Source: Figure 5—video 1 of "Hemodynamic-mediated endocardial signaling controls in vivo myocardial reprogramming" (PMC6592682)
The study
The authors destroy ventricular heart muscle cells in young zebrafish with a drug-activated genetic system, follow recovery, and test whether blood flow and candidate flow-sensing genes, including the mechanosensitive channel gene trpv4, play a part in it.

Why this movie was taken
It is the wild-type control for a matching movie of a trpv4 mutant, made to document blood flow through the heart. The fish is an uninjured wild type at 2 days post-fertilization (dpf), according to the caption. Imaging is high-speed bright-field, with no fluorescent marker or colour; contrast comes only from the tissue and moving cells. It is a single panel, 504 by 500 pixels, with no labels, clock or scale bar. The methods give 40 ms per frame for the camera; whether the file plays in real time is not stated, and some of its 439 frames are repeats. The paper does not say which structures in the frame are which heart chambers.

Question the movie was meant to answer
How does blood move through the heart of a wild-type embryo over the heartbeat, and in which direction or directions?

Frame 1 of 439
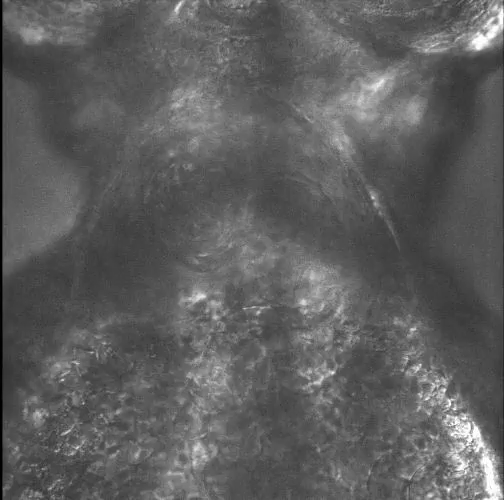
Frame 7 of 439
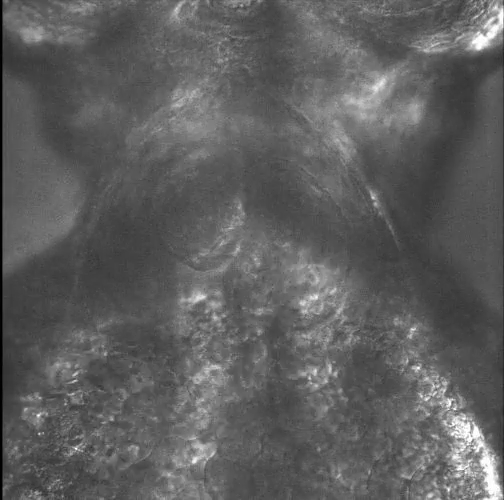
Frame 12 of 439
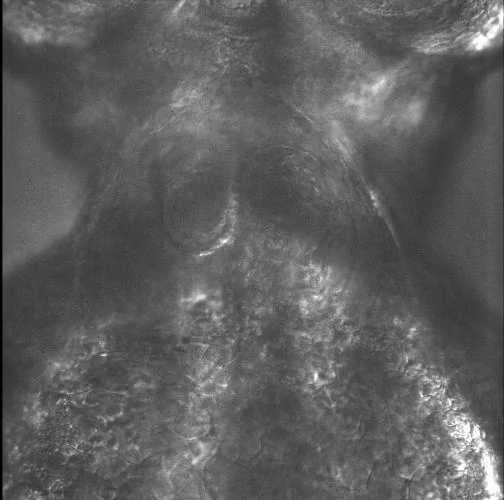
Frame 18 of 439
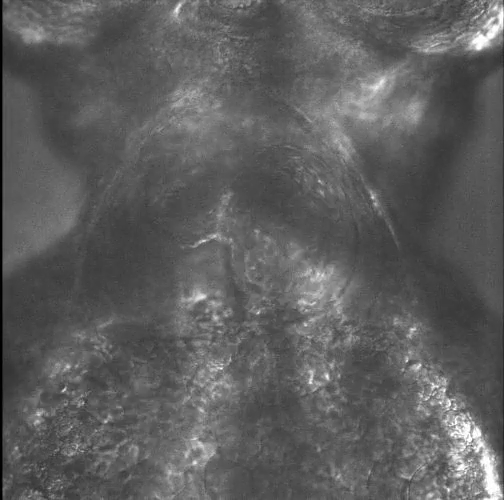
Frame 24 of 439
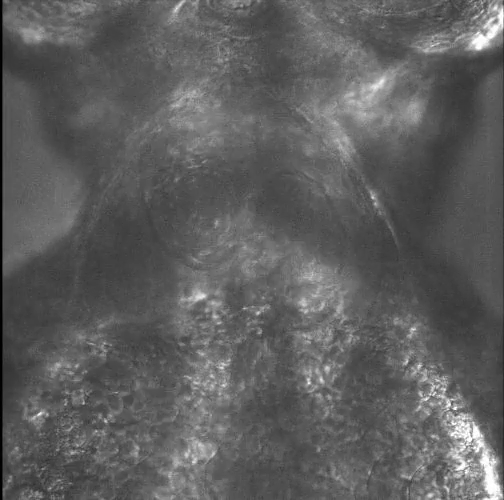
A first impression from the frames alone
The midline side of the ventricle keeps folding after the outer wall has rebounded. Seen: the outer wall springs back at about 15-19 while the midline wall is still drawn into a sharp angle. The order recurs at 226-231 and 394-397. Known: the early zebrafish ventricle is activated from the canal side toward the outflow. Inference: if activation alone set the order, the canal side should relax first, yet the side facing the probable atrium is last. Canal muscle with delayed or longer contraction, acting like a sphincter before valves form, could explain this. A full atrium pressing on the wall, or recoil differing by region, could also explain it.

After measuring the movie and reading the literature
Heart's inner groove unfolds late, near atrial squeeze
In two young zebrafish hearts the outer side of the ventricle springs back nearly a fifth of a beat before the groove next to the atrium unfolds, at about the time the atrium contracts; whether the atrium causes the unfolding is untested.

What is missing comes first. No movie here blocks atrial contraction or shows calcium or tension, so the cause of the late fold cannot be settled.

At two days the zebrafish heart is a looped tube: an atrium, a ventricle and a valveless canal between them. The first reader saw the ventricle's outer wall spring back while the midline wall stayed folded. The order is real in these two fish. With 58 repeated frames removed, the midline wall returned 3.65 +/- 0.39 unique frames after the outer wall, 18% of a beat, in 18 of 18 wild-type beats. The trpv4 mutant gave 3.89 +/- 0.50 frames in 17 of 17 beats, although its traces jump near the baselines. The author-response movies are copies.

Two findings narrow the claim. The fold lies close to the notch between ventricle and atrium in the authors' outline: it is the atrioventricular groove, not free ventricular wall. And in wild type, while the outer wall moves 15.6 pixels sideways, the fold moves 13.1; the gap grows only 2.6. Much of the rebound is the ventricle shifting with its groove, perhaps partly out of plane. I did not measure fold angle, so 'keeps folding' is unproven.

I infer two-step filling, at about 55%: relaxation recoils the outer wall, then the atrium fills the ventricle and opens the groove. In both fish the groove returns within about one frame of the atrium's inward movement, and in the mutant both turn at the same phase while the outer wall recoils gradually. Vermot and colleagues already describe early suction filling and later atrial filling; only the measured groove lag is left as new.

Several measurements go against this reading. The groove leads the tracked atrial wall at half-return in 18 of 18 wild-type beats and 10 of 18 mutant beats, and the wild-type atrium's fast inward phase follows the groove's turn. Atrial contraction starting elsewhere could explain that, but I did not measure it. Beat-to-beat correlation was weak (r=0.24), and flow through the canal was unreadable. The limb shortens slightly, from about 32 to 30.5 pixels, which a canal sphincter would also predict. I give the sphincter 20%.

The paper uses the movie only for normal flow direction. Blocking atrial contraction would decide: a passive groove should stay folded or open late; a sphincter should release on its own schedule.

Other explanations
1. Active, delayed or prolonged canal contraction (sphincter), about 20% as main cause. For: junction stays folded while the outer wall recoils (18/18 and 17/17 beats); slight further limb shortening, about 32 to 30.5 px; groove return precedes the tracked atrial point. Against: the limb's two ends shift nearly together (13.1 and 12.3 px); release lies close to the atrium in both fish. Untested: calcium, tension.
2. Full atrium pressing on the groove until it empties, about 15%, and hard to separate from the best explanation. For: atrium near maximal and its medial border closest at the hold. Against: groove moves before half-emptying in 18 of 18 wild-type beats.
3. Out-of-plane swing or tilt as the main source of the order, about 10%; a contribution is likely. For: common sideways shift, falling template match (0.83). Against: same order in a second fish in a different posture. A single focal plane cannot exclude it.
4. File artefact: rejected; repeats removed, beats regular, static control still.

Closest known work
Nearest: PMC2773122 (Vermot 2009), opened in passages. Same: embryonic zebrafish, second and third day, atrioventricular canal; early filling by ventricular suction (E wave) and by atrial contraction (A wave). Differs: flow direction, not wall order. Left as new: only the measured lag of the groove behind the outer wall, in 2 fish.
PMC3751826, opened in passages: wall-motion-driven flow model; canal moves with atrial and ventricular diastole; no lateral-versus-groove timing found.
PMC2291041, opened in passages: single-edge ventricular wall motion at 2-5 dpf, relaxation faster than contraction; one region only.
PMC10283270, opened in passages: cell displacement in atrium, ventricle and canal at 3-7 dpf; amplitudes, not this order.
PMC8558220, PMC5679653, PMC8284633, PMC13312083, PMC11346936: search results only, not opened.

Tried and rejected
A check's automatic tracking jumped between edges; replaced by guided tracking. A check's 20% and peak atrial times were unstable (SD 4.2 and 2.8 uf) and are not used for timing. A check's mutant lag line was off by one period through beat mispairing; a check corrects it. Guided traces still jump in places: wild-type atrium at phases 8-9, mutant lower wall at phases 2-5 and mutant outer wall at phase 23-0; the mutant jumps lie close to the starting baselines, so the mutant lag is less secure than its SD suggests. Canal blood-cell correlation was too weak at key phases (0.17-0.28) for a flow claim. Not done: fold angle over time, sideways-shift analysis in the mutant, atrial contraction at the venous end.

